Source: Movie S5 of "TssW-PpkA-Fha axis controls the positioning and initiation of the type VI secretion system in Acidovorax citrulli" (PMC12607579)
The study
The authors work with the plant-pathogenic bacterium A. citrulli strain AAC00-1. Its T6SS is a contractile, spear-like machine anchored in the cell envelope and used against neighbouring cells. They ask how accessory proteins, including the inner-membrane kinase PpkA, influence where and how often the machine is built.

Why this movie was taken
It is one of a set in which plasmid-borne accessory proteins are expressed, alone or together, in the same reporter strain; an empty-plasmid movie is the control. Here the plasmid carries PpkA, in otherwise parental cells. Two chromosomal fusions are imaged: sfGFP_TssL (green, T6SS membrane complex) and TssB_mCherry2 (red, contractile sheath). Live cells lie on an agarose pad under a wide-field microscope with a 100x objective. The four panels appear to be, left to right: green and red merged, phase contrast overlaid with green, green alone, red alone. The printed clock runs from 0 to 300 s, one frame every 10 s. No scale bar is visible.

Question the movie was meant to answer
When PpkA is expressed from a plasmid, how many TssL and TssB foci do cells have, where in the cell do they lie, and how do they change over time?

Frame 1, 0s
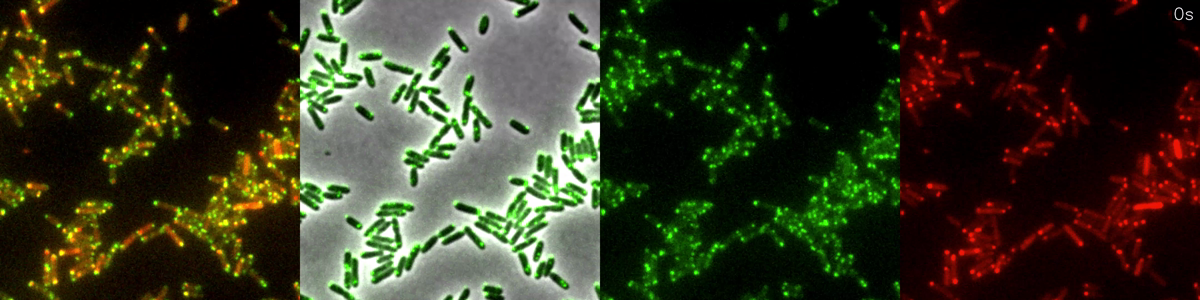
Each *A. citrulli* rod carries the parts of a contractile weapon. TssL belongs to the membrane complex, which spans the envelope and anchors the machine. In T6SSs studied elsewhere, a baseplate docks there, TssB and TssC polymerise into a sheath around an Hcp tube, contraction drives the spike outward, and ClpV recycles the spent sheath. A TssL focus therefore reports a likely anchoring site, whereas a TssB focus reports sheath subunits gathered into an assembly, whether extended or contracted. PpkA is a kinase; in *Pseudomonas aeruginosa* its relative promotes assembly by phosphorylating Fha. Here extra PpkA tests whether its supply affects how many machines form and where.

At 0 s the population is already armed: many cells hold compact TssB foci over a dim cytoplasmic pool, mostly near a pole or cell end, and sometimes more than one per cell. TssL forms numerous foci along cell edges and ends, and many coincide with TssB in the merge, as expected for sheaths built on membrane complexes. TssL foci look more abundant, so some anchors probably lack a sheath. A few cells are filled with bright TssB without a distinct focus, probably holding unassembled subunits, though their glow could hide one. One frame cannot separate active firing from stable or stalled structures, nor show PpkA's effect without the control.

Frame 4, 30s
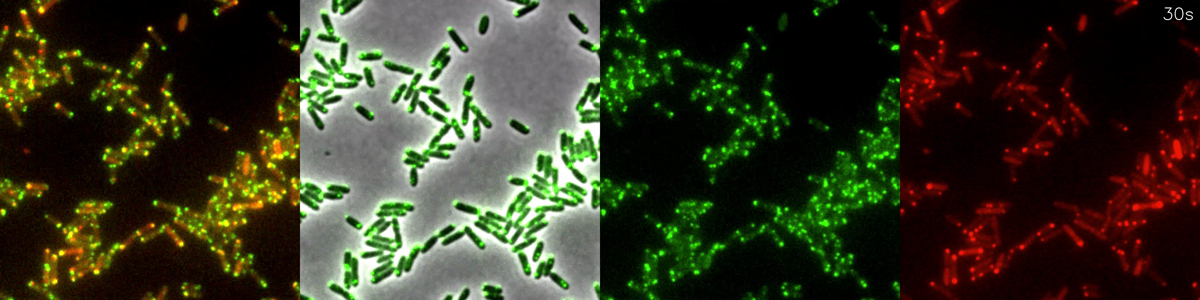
The anchoring layer holds still while the sheath layer is already turning over. TssL foci keep their places along cell edges and ends: about nine in ten can be matched from 0 to 30 s, against about six in ten TssB foci. This fits membrane complexes fixed in the envelope that outlast a single sheath. In enteroaggregative *E. coli*, baseplate foci likewise stay put while a sheath extends, contracts and is dismantled on them (PMC4604203).

Some TssB-rich cells turn their free pool into foci. In the chain joining the two lower clusters, two neighbouring rods have bright bodies at 10 s; by 20 s each has a strong TssB focus at the end facing away from the other, and its body has dimmed. In the large lower cluster, a long rod evenly filled at 0–10 s carries a focus at each end by 30 s, with a dimmer middle. Body signal falling in step with focus gain suggests subunits joining sheaths, more than focus drift or bleaching. No contraction can be identified, and 10 s sampling could miss one. Other filled rods, including the brightest, stay filled, so cells differ in when they assemble.

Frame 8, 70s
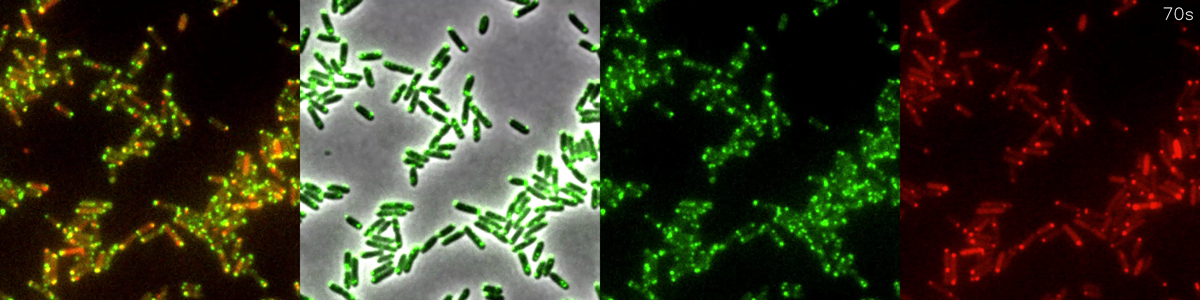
Sheath subunits are now clearly assembling and redistributing while the anchors stay put. In the large cluster, one rod had no polar TssB focus at 30 s, gained one by 40 s and still holds it at 70 s. A nearby focus was faint at 40 s, bright by 50 s and persists, and another appeared at a cell end at 60 s and brightened by 70 s. A row of four TssB foci meanwhile rearranged and thinned to about two. Gains beside losses make bleaching or focus drift a poor overall explanation, strengthening the earlier suggestion of turnover.

Foci that form within about 10 s and last at least 20–30 s could be short extended sheaths or contracted ones; no extension or contraction stroke is resolved. Foci that shift or vanish may be spent sheaths moving and being disassembled, probably by ClpV. Most TssL foci keep their places, consistent with lasting anchors, and the TssB-filled cells remain filled, so turnover is uneven between cells.

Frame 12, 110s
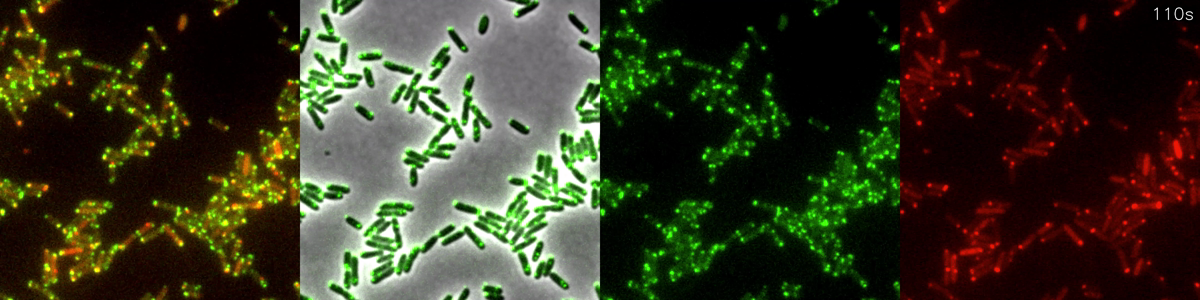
Sheaths are now moving and coming apart while their anchors stay in place. In an isolated rod above the large cluster, a polar TssB focus beside its TssL focus has been fading since about 70 s; it sits off to one side at 100 s and is about half its 60 s brightness by 110 s, while TssL stays at the pole. That suggests a spent sheath loosening and being taken apart, though its contraction was not seen. In a pair of rods on the upper right flank of the cluster, one TssB focus coincides with its polar TssL focus until 100 s, then weakens by about a third and splits inward at 110 s, while its neighbour's shifts between the pole and a position just inside it. In a slender rod below the brightest TssB-filled cell, a focus that had moved inward from one end stretches at 100 s and becomes two by 110 s, probably one sheath breaking up or two sheaths separating. Coincident foci elsewhere argue against channel misalignment.

The long TssB-rich rod brings a focus displaced inward at 70–90 s back to its end by 100 s, whereas the uniformly filled cells remain unchanged. Assembly remains uneven across the population.

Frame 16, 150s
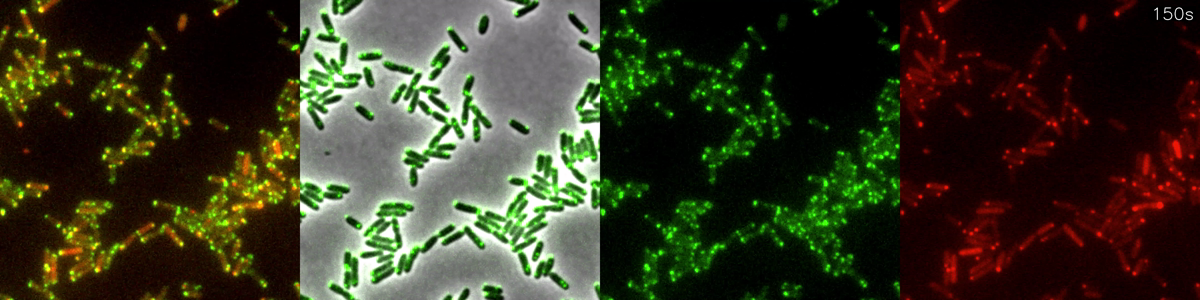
Sheath material is being gathered, moved and released in different cells at once. In the lower-right cluster, a short TssB-filled rod had no distinct focus through 140 s. It gains one at its end at 150 s as its body dims, consistent with assembly from its own pool. Nearby, a second TssB focus appears beside an existing one at 120 s and stays through 150 s, so a structure can form within one interval and then last at least 30 s.

Loss is slower in the isolated rod. Its polar TssB focus keeps fading and is gone by 140 s, while its body brightens slightly. That points to subunits returning to the free pool, probably through ClpV, and makes a shift out of focus or bleaching less likely. Its TssL focus remains at the empty pole. A focus near the cluster's edge holds its place until 130 s, then moves along the rod by 150 s, probably a released, spent sheath. No contraction is resolved.

TssL foci mostly stay put. The brightest TssB-filled rod remains filled, while the long rod with strong TssB foci at both ends keeps both, so some assemblies are long-lived or stalled.

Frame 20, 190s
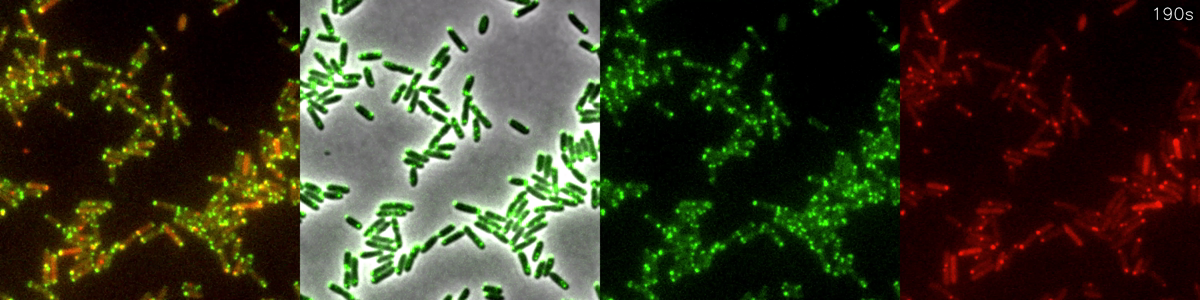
An anchor that lost its sheath now carries a new one. The isolated rod's pole has kept its TssL focus but no TssB focus since 140 s. At 180 s a TssB focus returns there, strengthens by 190 s, and the cell body dims to about half its 170 s signal. One cell thus shows loss, return of subunits to the pool and reassembly at the same anchor within about 50 s, the clearest cycle so far.

In the chain between the lower clusters, the upper rod's earlier focus at its outer end has dispersed by 160 s and its body is evenly filled. At 170 s it holds a bright focus at the opposite end, facing its neighbour, so assembly switched between ends that both carry TssL. The lower rod's end focus brightens at the same step as its body dims. The same two rods also gained foci together at 20 s; that could be coincidence or mutual triggering.

Beside them, a dim TssB focus stretches into a short streak at 150 s and is one brighter, compact focus at 160 s, a candidate sheath contraction that tilt or assembly could mimic. At the lower-left cluster's edge, an end focus moves inward between 150 and 160 s. Most TssL foci remain in place. The brightest rod becomes uneven by 160 s, with TssB strongest at one end.

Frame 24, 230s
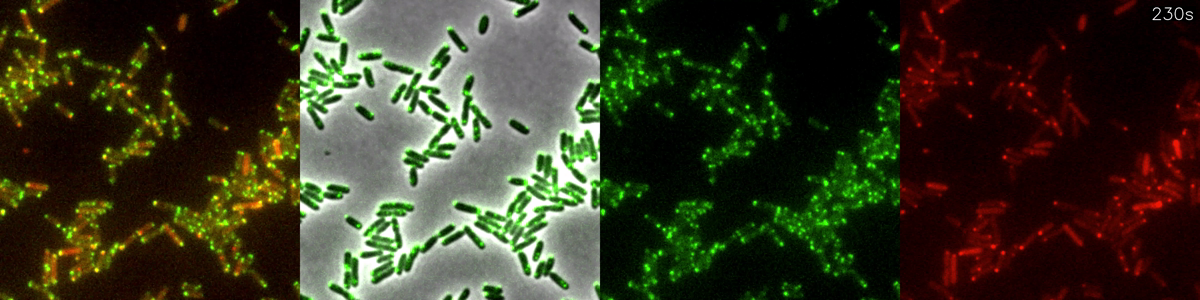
A lasting anchor acquires a sheath for a second time. The rod projecting from the left edge of the large lower cluster keeps a TssL focus at its outer pole throughout. TssB joined it at 40 s, faded slowly and was indistinct by 210 s; at 220 s a bright TssB focus is back on the same anchor and remains at 230 s, while the cell body dims. This is a second case, after the isolated rod, of an anchor apparently serving successive sheaths. *P. aeruginosa* also often runs several rounds at one site before moving to another (PMC6657622).

Other cells gain and lose sheath material meanwhile. A TssB focus in the upper central cluster brightens by about 200–210 s and persists. In a slender rod on the right flank of the large cluster, an end focus is bright to 210 s and weaker by 220–230 s, perhaps as a spent sheath is dismantled. Bright end foci in the chain between the lower clusters last throughout the interval, so lifetimes vary widely.

Most TssL foci stay put. Where a few crowded rods slide past each other between 200 and 210 s, their TssL foci travel with them, as expected for envelope anchors. The brightest TssB-filled rods stay largely filled. No contraction stroke is resolved.

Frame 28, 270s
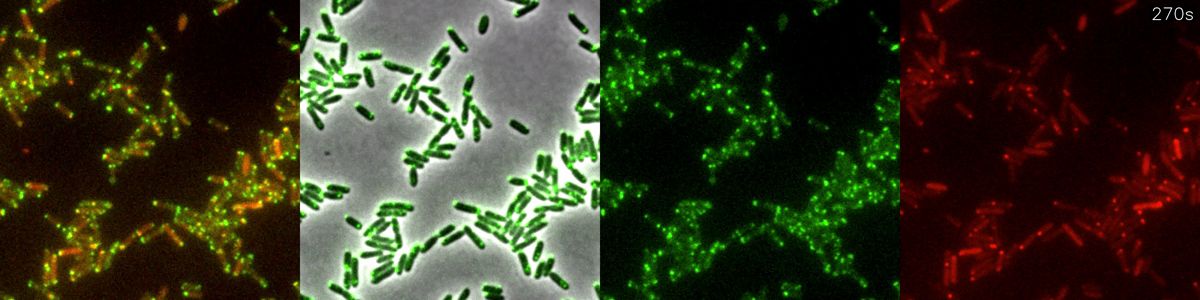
Sheaths are forming and breaking up side by side in the large lower cluster. A rod just below the long TssB-filled cell keeps a weak end focus until 240 s. By 250 s that focus brightens as the cell body dims, then persists to 270 s, again consistent with free subunits joining an assembly. Another focus deeper in the cluster appears by 250 s and stays put.

On the cluster's left side, the bright TssB focus at 230 s gives way by 240 s to a row of weaker spots, which rearrange through 270 s. A spent sheath may be fragmenting or being dismantled, although new assemblies could contribute. Near the upper right flank, a focus that had long been compact beside a polar TssL focus stretched inward at 230 s; it is compact at the pole again at 240 s and stays so. That could be a sheath extending and contracting, a second candidate, but a brief tilt or displacement of one spent sheath could mimic it.

TssL foci mostly remain in place. The brightest rod and the long rod both keep a TssB concentration at one end while their bodies stay filled, so a large pool can coexist with an assembly or a stalled aggregate.

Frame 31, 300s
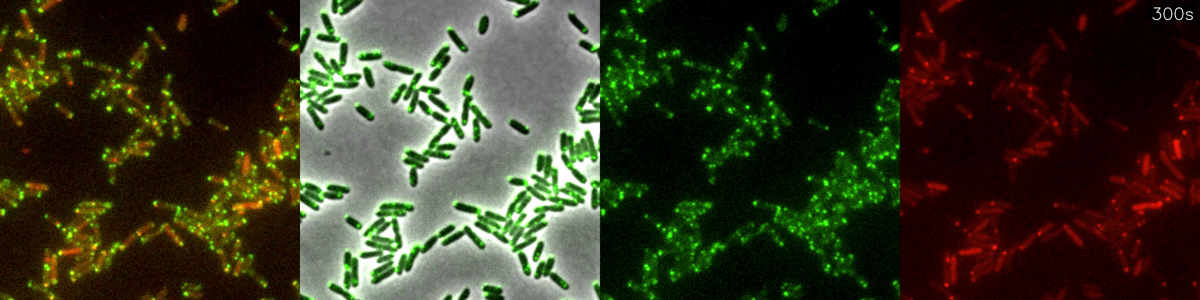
The cells are still cycling sheath material at the end of the movie, with formation and loss in neighbouring rods. On the right flank of the large lower cluster, in the slender rod below the brightest cell, an end TssB focus lies farther inside the rod at 280 s and has dispersed by 290 s, leaving only the body signal. That sequence suggests a sheath released from its anchor and then disassembled, here within about 20 s and faster than the earlier polar fade. Just below the long TssB-filled rod, a compact focus holds until 290 s, then becomes two weak spots at 300 s, probably fragments of a spent sheath. Higher on the right flank, a rod with no end focus through 290 s has one at 300 s at a pole that already carried TssL, probably a new assembly.

Most TssL foci still keep their places, and the brightest rods stay filled. In the isolated rod, the second polar focus is fading again by 290–300 s on its unchanged anchor. Over 300 s, these PpkA-expressing cells show mostly peripheral, often polar anchors that outlast many TssB foci; attributing that pattern to PpkA requires the empty-plasmid control.

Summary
*A. citrulli* builds its T6SS on anchors that last longer than many of the sheaths they carry, and single anchors appear to be used again. TssL foci lay along cell edges and ends, and most kept their places from 0 to 300 s. TssB redistributed above them within tens of seconds. One isolated rod showed a full cycle: its polar TssB focus faded from about 70 s and was gone by 140 s as the cell body brightened slightly, then a new focus formed on the same TssL focus at 180 s as the body dimmed to about half. A second rod gained TssB on a lasting TssL focus at 40 s, lost it by 210 s and regained it at 220 s. Another rod moved its main TssB focus from one end (20–140 s) to the other (170 s). Several TssB-rich rods dimmed as foci formed (20–30, 150, 170 and 250 s), as expected if free subunits joined sheaths. Other foci moved inward, split or dispersed (100–110, 150–160 and 280–300 s), probably spent sheaths being dismantled, with ClpV the likely agent from other systems. Short TssB streaks became compact at 160 and 240 s, but no contraction was resolved.

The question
Here, cells average roughly two detectable TssL foci and just over one TssB focus at 0 s; these are estimates for about 120 cells and depend on the detection threshold. TssL lies at the periphery and often at poles; TssB lies mainly at or near cell ends, about half of it on a TssL focus. Of the 80 brightest foci of each kind at 0 s, about 80% of TssL sites but only about 30% of TssB sites still hold a focus at 300 s; a TssB site may have been refilled.

In the empty-plasmid movie, measured the same way, only about 40% of TssL sites and 16% of TssB sites do. PpkA-expressing cells therefore seem to hold their anchors in place longer, with no clear rise in focus number. This is one field each, the control is more crowded, and bleaching differs, so it needs replicates. Wide-field blur prevents exact counts, and 10 s sampling can miss firing.

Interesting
1. Extra PpkA may lock sites in place. In *P. aeruginosa* lacking the opposing phosphatase PppA, sheaths assemble repeatedly at one location (PMC6657622), and in *Serratia* PppA promotes spatial reorientation (PMC6082577). The persistence is measured, but the cause is a guess. Compare kinase-dead PpkA and PppA overexpression in matched fields.

2. Some TssB-filled rods keep a large free pool. The isolated filled rod at the top also has diffuse TssL without a clear focus, so it may lack an anchor; the brightest rod gathers TssB at one end only after 150 s. The filling is clear, but the link to TssL is tentative. Correlate TssL foci with TssB pool in single cells, and test viability.

3. TssL foci outnumber TssB foci. Some anchors may be idle between rounds, waiting for a baseplate, or may be incomplete TssL clusters. I am fairly sure of the excess but unsure of its cause. Label TssK alongside TssL.

4. Touching rods keep their outlines in phase contrast, with no obvious rounding or lysis over 300 s, although a few slide past each other. Immunity may protect sister cells, or few attacks may land. Mix with susceptible prey and add a permeability dye.

